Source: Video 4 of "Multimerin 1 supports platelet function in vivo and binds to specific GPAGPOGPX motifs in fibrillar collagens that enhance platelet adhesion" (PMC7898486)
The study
The authors made mice lacking multimerin 1 (Mmrn1), a large protein stored in platelets and endothelial cells, and tested their platelets in injured vessels and on protein-coated surfaces. They also searched for collagen sequences that bind the protein.

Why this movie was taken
It is a real-time record of whole blood from an Mmrn1-/- mouse perfused through a microchannel coated with Horm collagen (horse collagen, mostly type I, some type III). A separate movie shows wild-type blood. The text cites it with the high shear tests (1500 per second). Blood for real-time assays was taken into heparin; platelets in this assay are labelled with the green dye DiOC6(3), shown here in grey, so bright signal is platelets. Single panel, inverted epifluorescence microscope with image intensifier, original magnification x20; no scale bar or stated frame interval. Printed labels mark two parts: the start (30 s), and images at and after 4 min. The labels may not be a running clock. The bright diagonal line at lower right is not identified.

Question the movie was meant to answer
How do platelets without Mmrn1 behave on a collagen surface under flow over time?

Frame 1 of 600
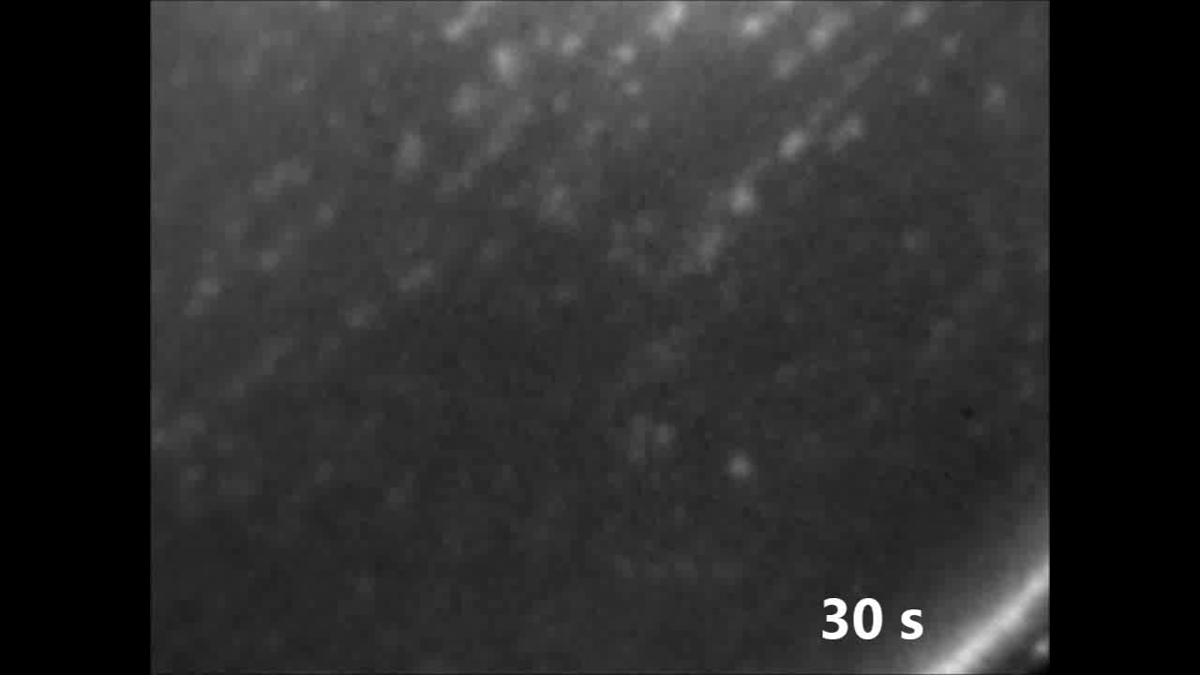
Whole blood from a mouse lacking Mmrn1 is meeting fibrillar collagen under flow, a stand-in for a vessel wall stripped of endothelium. In normal platelets at high shear, plasma von Willebrand factor binds the collagen and unfolds, and platelet GPIb catches it in brief, fast-reversing bonds that slow the cell. GPVI and integrin α2β1 then engage collagen directly, the platelet activates, releases ADP, thromboxane and granule proteins, and αIIbβ3 links newcomers into aggregates. Multimerin 1 is one of the released proteins and, in other work, binds collagen and von Willebrand factor and supports platelet adhesion. Heparin restrains thrombin, so growth here should depend mainly on these adhesive and secretory steps. The test is whether capture, firm adhesion or build-up suffers without Mmrn1.

At the 30 s label, the platelets are in an early, sparse stage: DiOC6(3) marks scattered small spots, probably single platelets or little clusters, with most of the surface still bare and no large aggregates. Many signals form oblique rows and streaks roughly parallel to the bright line, which is possibly the channel edge. The rows could be platelets caught along collagen fibres or strung out along the flow, and the streaks could be cells moving during exposure; one frame cannot separate attached from passing platelets.

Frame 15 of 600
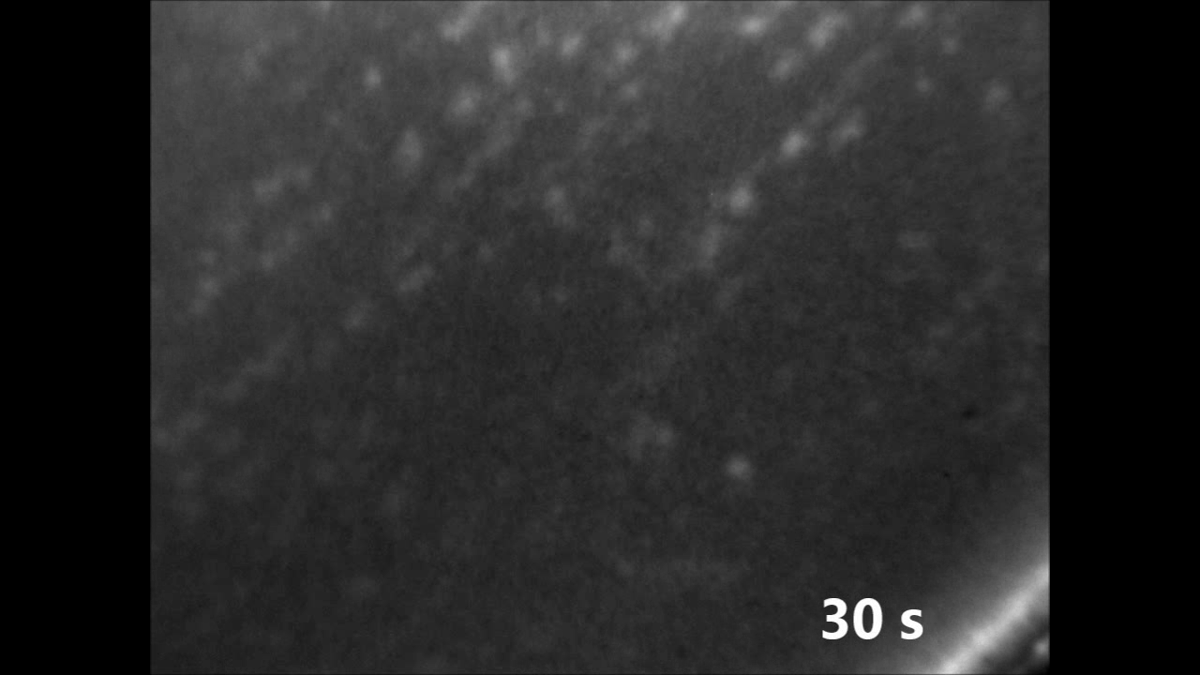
The Mmrn1-deficient platelets already on the collagen are holding against the flow. The brighter spots, including the isolated one and those strung along the most conspicuous row, keep their places through the interval, and so do most oblique streaks. This weakens the idea that the streaks are cells blurred by motion; they are more likely attached platelets lined up along fibres or with the flow. Brief GPIb–von Willebrand factor bonds alone usually let platelets creep downstream, so staying put suggests that GPVI and integrins, α2β1 or αIIbβ3, have taken over.

One newcomer shows the earlier step. A platelet lands on bare surface beside the densest group, slides about half its own width along the row direction over the next few images, then stops and holds. Its neighbours do not shift, so the slide is its own, as expected when GPIb tethering gives way to firmer bonds. Capture, creep and arrest can therefore all occur without Mmrn1, though their efficiency cannot be judged here. No aggregate visibly enlarges; the diffuse brightening comes and goes, so it is not platelet build-up.

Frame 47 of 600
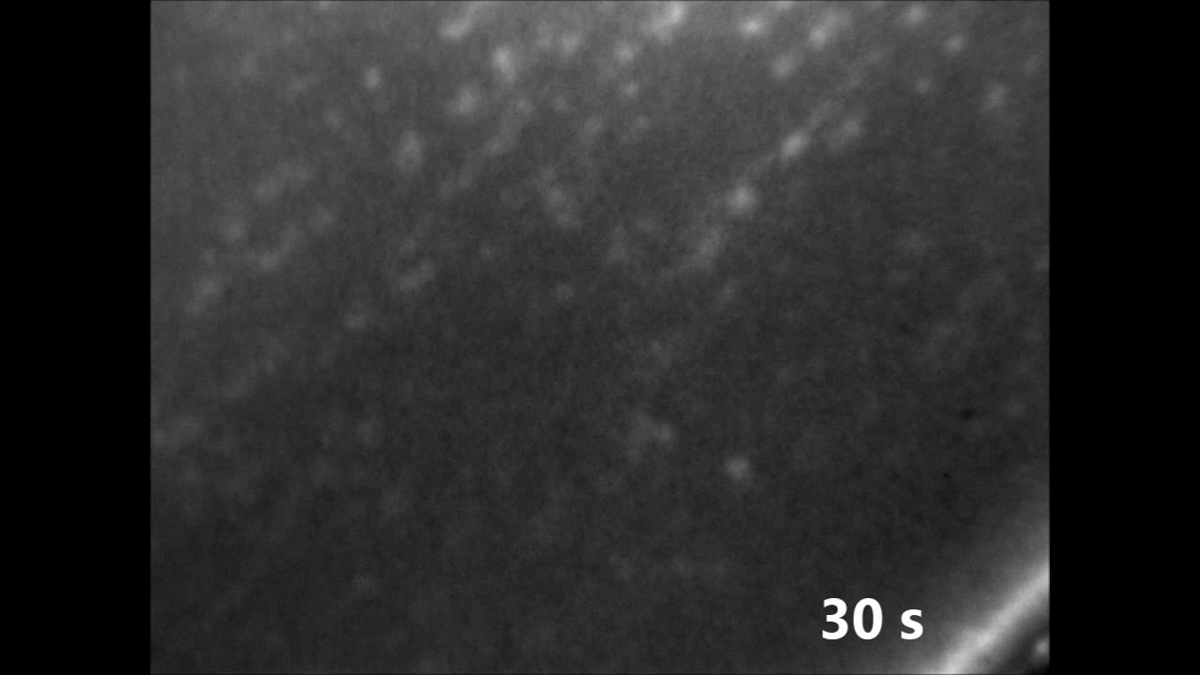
The Mmrn1-deficient platelets remain in a phase of stable attachment, and the first small local gain appears. Beyond one end of the conspicuous row, a weak DiOC6(3) spot brightens and lengthens late in the interval and stays brighter to its end, while its neighbours do not change. That suits one more platelet caught beside or on an attached one; αIIbβ3 bridging after ADP and thromboxane release, or binding to collagen or von Willebrand factor right next to it, would look the same.

Elsewhere the brightest platelets or small clusters, including those along the row and the isolated one on bare collagen, stay in place without clearly enlarging. Holding longer against flow strengthens the case that their adhesion is no longer only brief GPIb–von Willebrand factor tethering, and probably rests on collagen receptors and activated integrins.

The fainter signals between these platelets are less steady: weak streaks and spots fade, reappear and change outline from frame to frame. They could be platelets passing close to the surface or touching it briefly, so the reading of most streaks as attached cells fits the brighter ones better than the faintest.

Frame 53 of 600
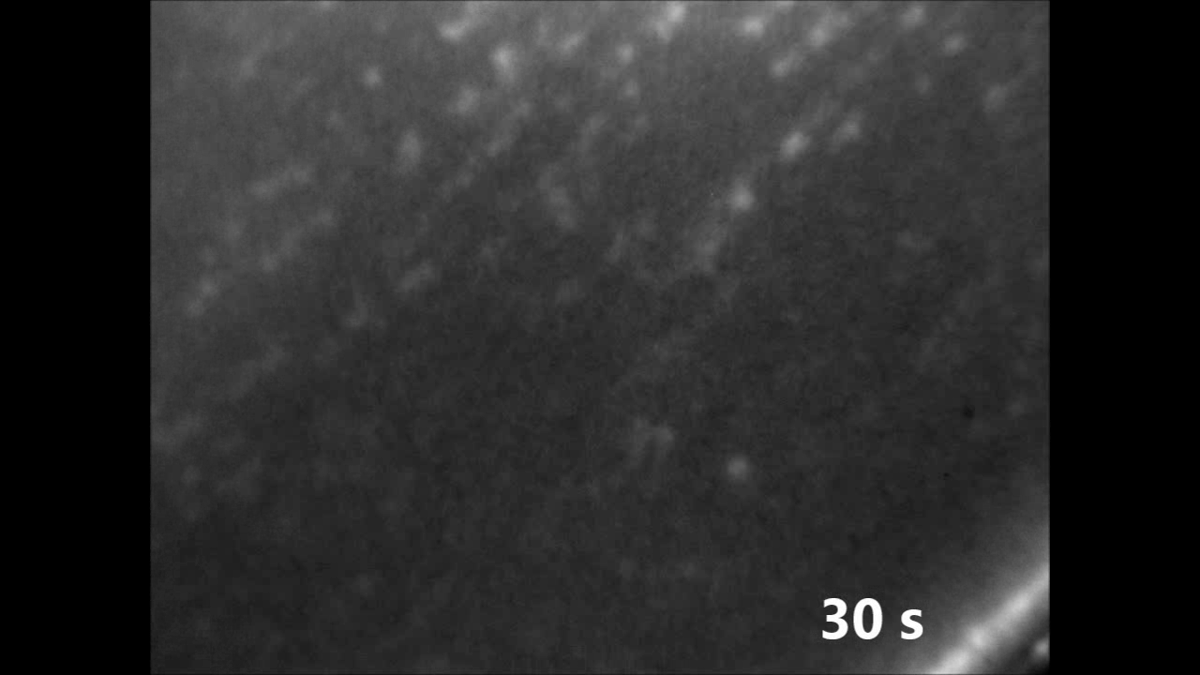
The attached Mmrn1-deficient platelets keep their grip while something brightly fluorescent probably sweeps through the blood above them. A broad haze, elongated parallel to the rows and the bright line, appears abruptly and is gone by the current frame. That is far too brief for platelet deposition. DiOC6(3) also stains leukocytes, so a leukocyte or a loose platelet clump streaming out of focus could explain it; an illumination fluctuation is less likely, but not excluded, because the haze is local and elongated. If it is a passing cell, its long axis marks the line of flow, which favours rows of platelets strung out along the flow, though flow-aligned collagen fibres would look the same.

The main platelets in the conspicuous row and the isolated one on bare collagen are in place afterwards, neither detached nor clearly larger. Fainter streaks between them still vary, so firm adhesion continues without visible aggregate growth.

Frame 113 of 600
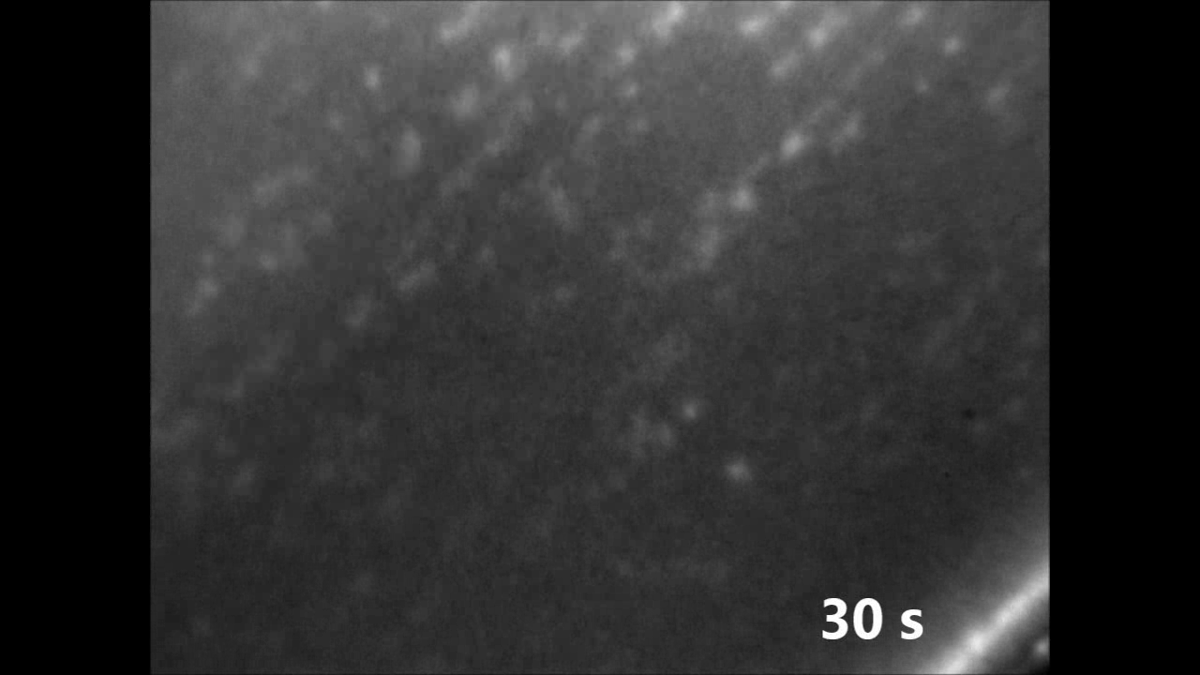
The Mmrn1-deficient platelets are gaining neighbours at a few places, although recruitment is still slow. Beside one of the brightest platelets in the conspicuous row, a fainter spot appears early in the interval and stays, so the pair now merges with the dimmer patch next to it. A second faint spot settles later among the scattered platelets on the far side of the dense group. An activated platelet could hold a newcomer through released ADP and thromboxane plus αIIbβ3 bridging, but the newcomers may equally have bound collagen or von Willebrand factor right next to it; the images cannot tell these apart.

Another platelet appears near the isolated one just before the end of the interval, so it may be newly caught or merely pausing on brief GPIb bonds.

The established platelets neither slip visibly nor clearly enlarge. Thin faint signal joins two of them along the row, possibly a collagen fibre carrying platelets or a drawn-out membrane tether. Without Mmrn1, then, capture and stable holding continue, while most of the collagen remains bare.

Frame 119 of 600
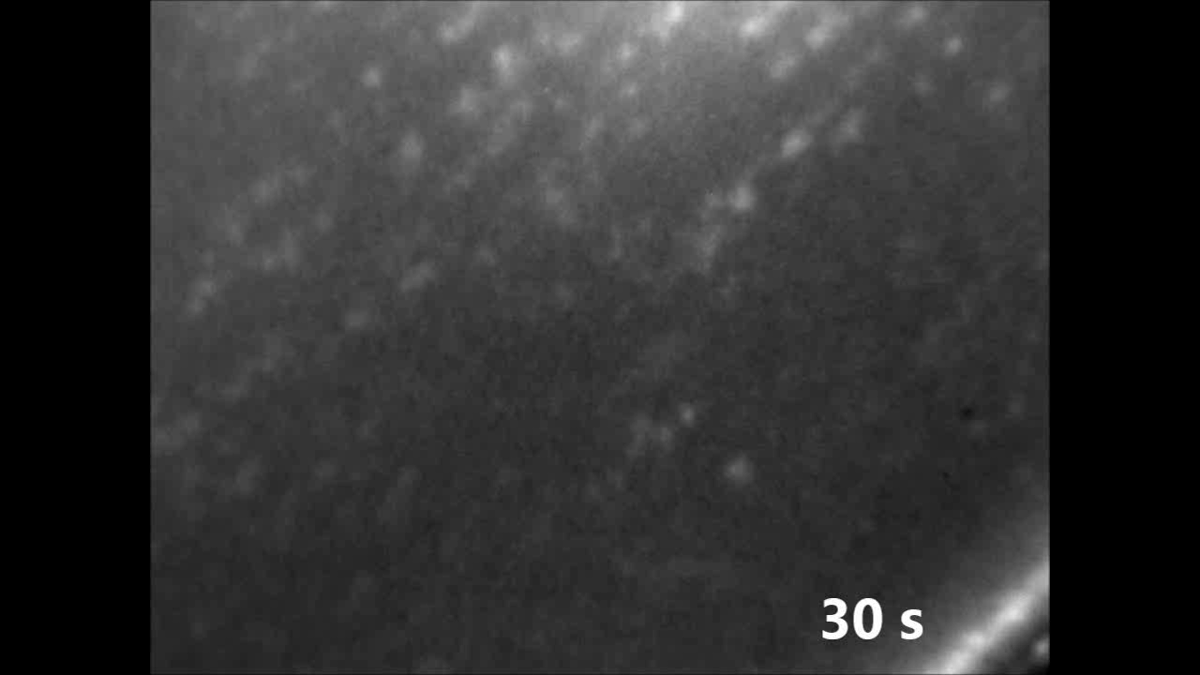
The Mmrn1-deficient platelets hold on as another bright body probably passes above them. A broad haze, stretched along the platelet rows, rises beside the densest group and has mostly faded by the current frame, leaving some glow there. Deposited platelets would not vanish so quickly. A DiOC6(3)-stained leukocyte or loose clump out of focus remains plausible, though the haze covers so much of the field that stray light is also possible.

The second platelet near the isolated one persists throughout, so its arrival was more than a momentary touch. It seems to edge slightly along the row direction while its neighbour stays put, which could be the slow creep of GPIb–von Willebrand factor bonds before integrins lock it, but the shift is close to the limit of what can be resolved. The newcomer beside the bright row platelet also stays, so local recruitment without Mmrn1 has survived continued flow. No further aggregate growth is visible.

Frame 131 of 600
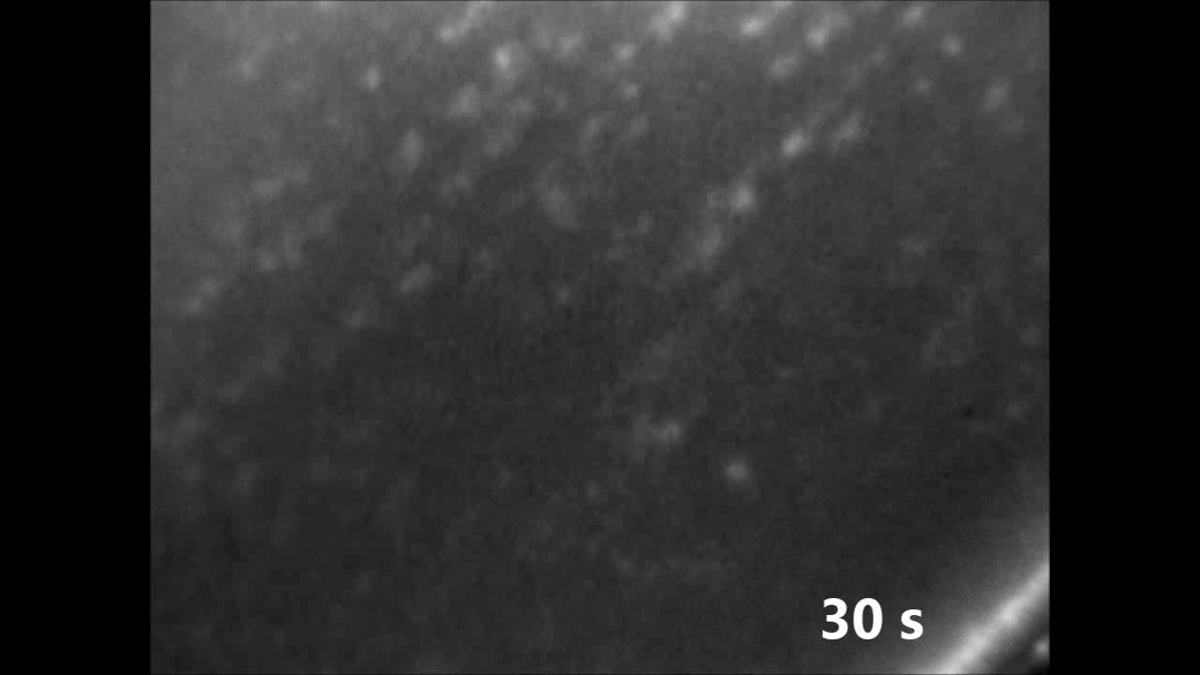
The recently arrived Mmrn1-deficient platelet near the isolated one is translocating over the collagen instead of holding still. It shifts step by step along the row direction, then slows as it reaches a faint patch of signal and nearly merges with it. This makes the slow creep suspected earlier much more convincing, because its fixed neighbours rule out drift of the whole field. The behaviour fits GPIb–von Willebrand factor bonds breaking and re-forming under drag. Slowing at the patch could mean that integrins or GPVI are engaging, or that platelets already there are holding it, but it may yet move on. Its path probably points downstream, which supports flow-parallel rows.

The isolated platelet and those in the conspicuous row keep their places without clear growth, so stable adhesion and mobile tethering coexist without Mmrn1. Another elongated haze flashes past and vanishes, again too brief for deposition.

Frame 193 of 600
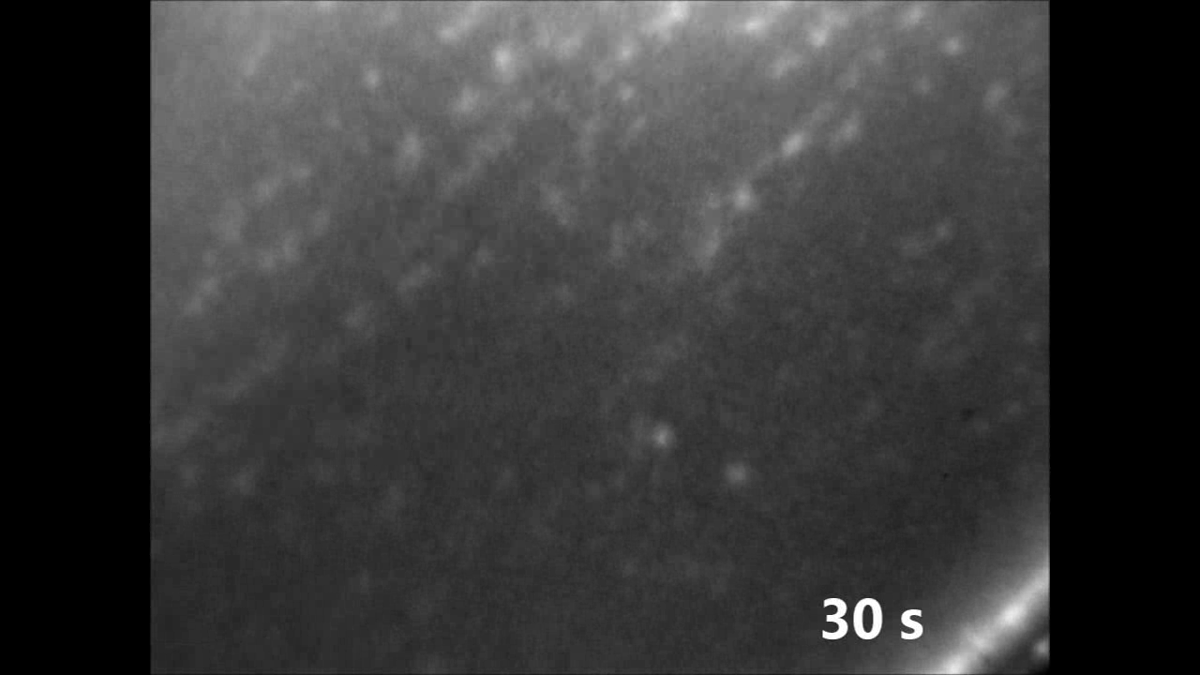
The translocating Mmrn1-deficient platelet has arrested. Early in the interval it finishes its last small steps, merging with the faint patch and condensing into one compact, brighter DiOC6(3) spot about two spot-widths from where it first appeared, and then it holds position through the current frame. Creep followed by a lasting stop is what is expected when GPIb–von Willebrand factor tethering gives way to GPVI signalling and integrin α2β1 or αIIbβ3 bonds. So a platelet without Mmrn1 can make that transition, although it may have been stopped by platelet material already at the patch rather than by collagen itself.

A weaker newcomer does something similar. It appears on bare collagen between the conspicuous row and the bright line well before the current frame, edges along in the same direction, and settles beside a fainter spot. A shared direction of creep makes it likely that this is downstream. Even the isolated platelet yields by a small fraction of its width in that sense, so firm attachment need not be rigid.

The bright row platelets stay fixed without clear growth, and the thin link between two of them persists. Hazes sweep through and clear, leaving no visible deposit. Adhesion is being consolidated, but aggregates are not yet building.

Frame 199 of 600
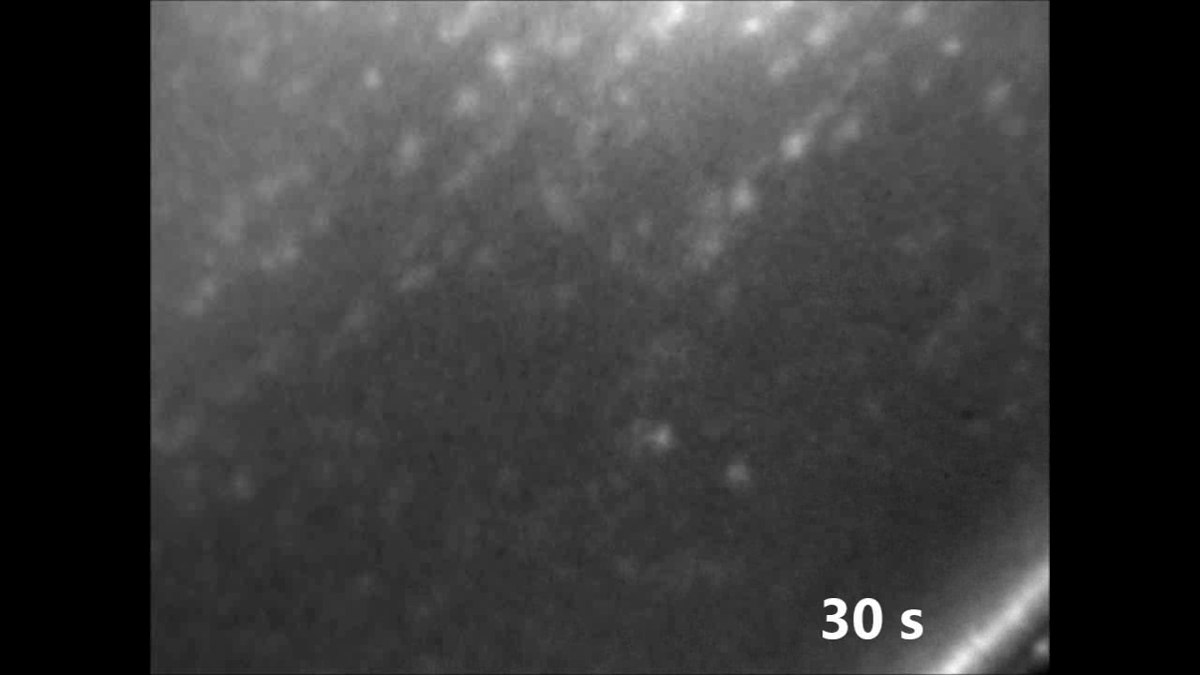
Most Mmrn1-deficient platelets remain firmly held, with no sign of a growing aggregate. The platelet that crept and then stopped keeps its place, as do its isolated neighbour and the bright platelets along the conspicuous row. That extends the evidence for lasting bonds, probably GPVI and integrins, although the added time is short. In the densest group one attached platelet may be starting to give way, with a very small shift in the same direction as the earlier creep.

Weaker contacts also survive. The faint pair of DiOC6(3) signals on bare collagen, between the conspicuous row and the bright line, is less distinct in the current frame but still at its sites, so nothing shows that these platelets let go.

Another broad glow floods the densest group and mostly clears without leaving a deposit. It lifts platelets and bare collagen by the same amount, so the platelets stand out from their surroundings no more than before, and the bright line does not brighten. Stronger excitation would have raised all of them in proportion. The glow is therefore extra light from something out of focus, probably a DiOC6(3)-stained leukocyte or loose clump carried past; its travel cannot be followed because the peak fills a single image.

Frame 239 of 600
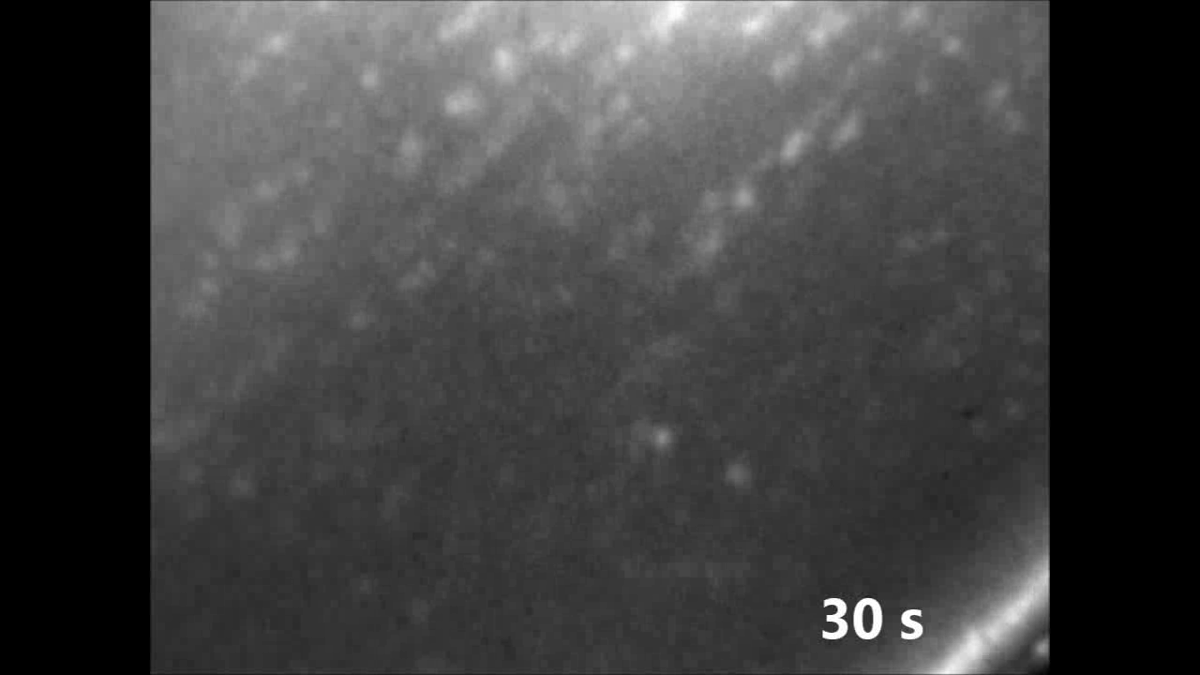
The Mmrn1-deficient platelets now show their clearest local build-up so far, together with another creeping newcomer. In the densely covered area, away from the conspicuous row, one attached platelet or small cluster abruptly brightens and broadens about midway through the interval, then stays that way. Lasting, confined gain of DiOC6(3) signal fits one or a few platelets caught from the blood better than a passing glow. Released ADP and thromboxane with αIIbβ3 bridging could hold them, but binding to adjacent collagen or von Willebrand factor would look the same.

On the side of the dense area where platelets are sparser, a bright newcomer appears abruptly in the first half of the interval and then edges along in the same direction as the earlier creeper, which supports that direction as downstream. Within the dense area, a platelet attached since the start of the film slips by about half its width in the same sense and holds again, so established bonds can still give way briefly.

The platelet that crept and stopped and its isolated neighbour hold their positions. In the conspicuous row one bright platelet lengthens slightly on its downstream side, by spreading or by gaining a neighbour. Recruitment is patchy, and most collagen remains bare.

